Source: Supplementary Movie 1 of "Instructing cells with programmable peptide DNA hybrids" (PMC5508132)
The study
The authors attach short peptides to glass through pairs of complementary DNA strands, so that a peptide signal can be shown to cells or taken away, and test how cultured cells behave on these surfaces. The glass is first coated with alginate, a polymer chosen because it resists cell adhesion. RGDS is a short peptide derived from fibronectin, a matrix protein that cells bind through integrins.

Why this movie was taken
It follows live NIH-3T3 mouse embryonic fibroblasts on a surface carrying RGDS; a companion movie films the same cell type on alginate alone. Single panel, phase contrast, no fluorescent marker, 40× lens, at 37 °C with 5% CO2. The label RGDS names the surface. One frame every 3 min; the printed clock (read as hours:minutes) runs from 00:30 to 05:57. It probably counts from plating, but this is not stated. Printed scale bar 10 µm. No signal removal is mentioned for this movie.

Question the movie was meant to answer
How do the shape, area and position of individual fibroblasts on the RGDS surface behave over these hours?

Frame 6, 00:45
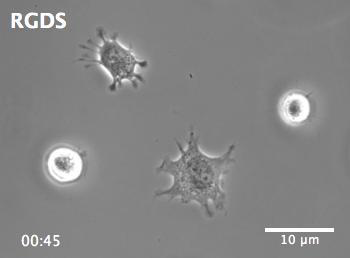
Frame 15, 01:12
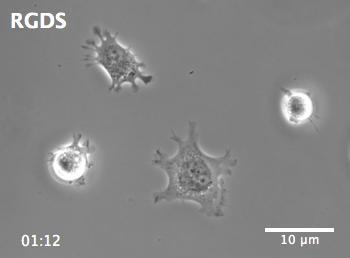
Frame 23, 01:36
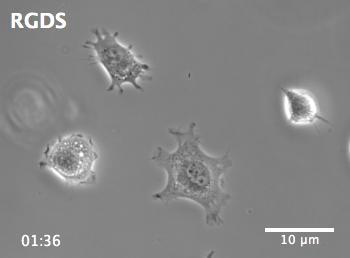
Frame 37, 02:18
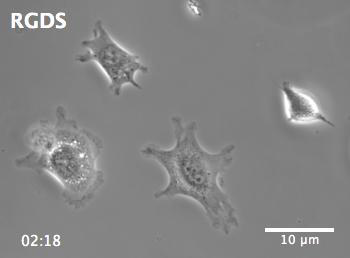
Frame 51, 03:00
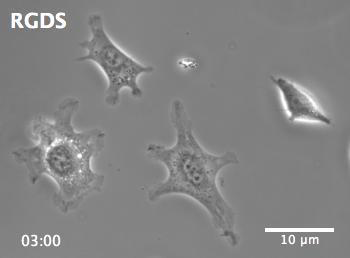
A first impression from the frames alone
A settling body that is dark rather than phase-bright merges into a spreading fibroblast's outline within about 15 min. Seen: out-of-focus rings lie nearby at 01:36. By 01:39-01:42 a small oval body touches the cell, and by 01:51-01:54 it overlaps it. At 01:42 the body looks granular and rather dark, unlike the bright, tall round fibroblasts in the same field. Known: intact suspended cells are usually strongly phase-bright, permeabilised cells and ghosts lose that brightness, and fibroblasts can act as non-professional phagocytes. Inference: the body may be a dying cell, a cytoplast or an apoptotic fragment that is being captured, rather than a healthy neighbour. The overlap is fast and happens while the host is pushing lamella outward all round, which could help it ride over or under the body. The background does not mention such an event.

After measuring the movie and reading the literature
A drifting small body sticks onto a spreading fibroblast
In one filmed case, a small drifting body lands beside a spreading fibroblast, shifts onto its edge between two frames 3 minutes apart and leaves a bright patch there to the end of the film, but nothing shows that it was dead, swallowed, fused or even lying on top.

One of the four fibroblasts followed in this film acquires a foreign body. Out-of-focus rings appear near it at 01:36; at 01:39 a granular oval lies slightly out of focus against it; from 01:42 to 01:48 the oval is in focus with a waist toward the cell; at 01:51 it overlaps the cell's edge. That rings and oval are one object is inferred. The shift of about 16 px falls within one 3-minute interval. It is not a focus or exposure jump: the landing site doubles in brightness while three control regions barely change, and the place it left loses its contrast.

The body is small, about 40-50% of the projected area of the two round cells. Its core is darker than theirs, so the first reader's contrast holds for these three frames. But the host was about as dark when it began to flatten, and the body is bright when out of focus and bright again after the shift. Darkness therefore says nothing specific about death.

The body may have been lifted onto the cell, but this is untested. When I compared the defocused body with the later patch, an unrelated cell region matched better, so texture gives no support, and there is no focal series. Over, under or beside the margin all remain possible.

No digestion is seen. The patch fades between 02:03 and 02:15, then stays textured until 05:57, with little change in its offset from the nucleus. No second nucleus is visible. This is weak evidence against a whole neighbour and against uptake with inward transport. Later movement is too small to show whether the patch travels with the cell.

Other films advise caution. In Movie 3 a bright particle appears to be swallowed by a spreading cell, yet stays fixed on the glass until the cell moves off; a round cell there rides on a spread cell and later leaves. In Movie 4 one cell on alginate holds a bright inclusion for hours, so lasting bright bodies are not particular to RGDS. The exact event was seen in 0 of 4 other films at the frames sampled.

The source paper does not mention it in what I examined; its survival assays read close to 100%, but not for floating material. Fibroblasts engulfing dying cells and particles is known. This is one unlabelled event of a familiar kind. Annexin V or propidium iodide, a membrane dye and a z-stack are needed before a dying cell, uptake or fusion can be claimed.

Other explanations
(a) Engulfment of a dying cell or fragment, about 20%. For: stable retention, and fibroblasts can do this (PMC7461560, PMC5712531). Against: no closed vacuole outline, no transport to the nucleus and no visible breakdown by 05:57. The source's live/dead assays show survival close to 100% on RGDS, but these count cells after washing, so do not exclude one floating dying cell.

(b) A small intact neighbour spreading beside, under or on the host, about 20%. For: waist and elongation before overlap, later flattening and ruffles on that side. Against: no nucleus or phase seam visible, no separation by frame 110. In Movie 3 a round cell on a spread cell does leave it (n = 1).

(c) Fusion of a cytoplast or fragment with the host, about 5%. For: outline lost and brightness fading after frame 33. Against: textured patch remains to frame 110.

(d) The host merely spreads over a body fixed to the glass, about 5%. Seen in Movie 3: particle at (102-105, 258-261) px from frame 89 to 315 while a cell spreads over it and moves away. Against it here: the body's own place empties as it moves. Later movement does not help: over 5-frame steps nucleus and patch both move only 0-4 px, too little to separate travel with the host from rest.

(e) Focus, exposure or splice artefact, under 1%.

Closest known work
Nearest: PMC7461560 (passages opened): time-lapse of dermal fibroblasts moving toward and engulfing melanosome clusters, and uptake of annexin V-positive apoptotic melanocytes. Same: fibroblasts take on extracellular bodies in culture. Differs: human dermal cells, labelled cargo, internalisation supported by electron microscopy. What is left as new: only the setting (a spreading 3T3 cell on RGDS-DNA) and the single 3-min shift; no mechanism.

PMC5712531 (passages opened): review; fibroblasts known for half a century to clear apoptotic cells; non-professional phagocytes can take hours to respond.

PMC3485219 (passages opened): smooth muscle cells ingest aged red cells, with a 30-min exposure before the chase, so fast uptake by a non-professional phagocyte is not excluded; different cell, target and labels.

PMC5505699 (title and abstract opening only): entosis in epithelial cells; a different process.

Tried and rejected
Texture match as proof that the body is raised: failed, control matches better (0.62-0.64 against 0.50-0.55; host control 0.43-0.47). Co-movement with the nucleus: movements of 0-4 px, undecided. Whole-cell area of the host: mask leaked into the clock and other cells from frame 31. Distance-zoned means for the body gave a positive core, contradicting the direct dark mask; not used. Mean brightness of the vacated site is uninformative (dark core and halo cancel); SD used instead. 'Dark means permeabilised': not specific, the flattening host is about as dark. Movie 3 particle as an engulfment repeat: it stays fixed while the cell leaves; before frame 81 the track often jumped to a neighbouring round cell, so only frames 89-315 count. Kymographs: undecided. Literature searches in checks returned nothing relevant.

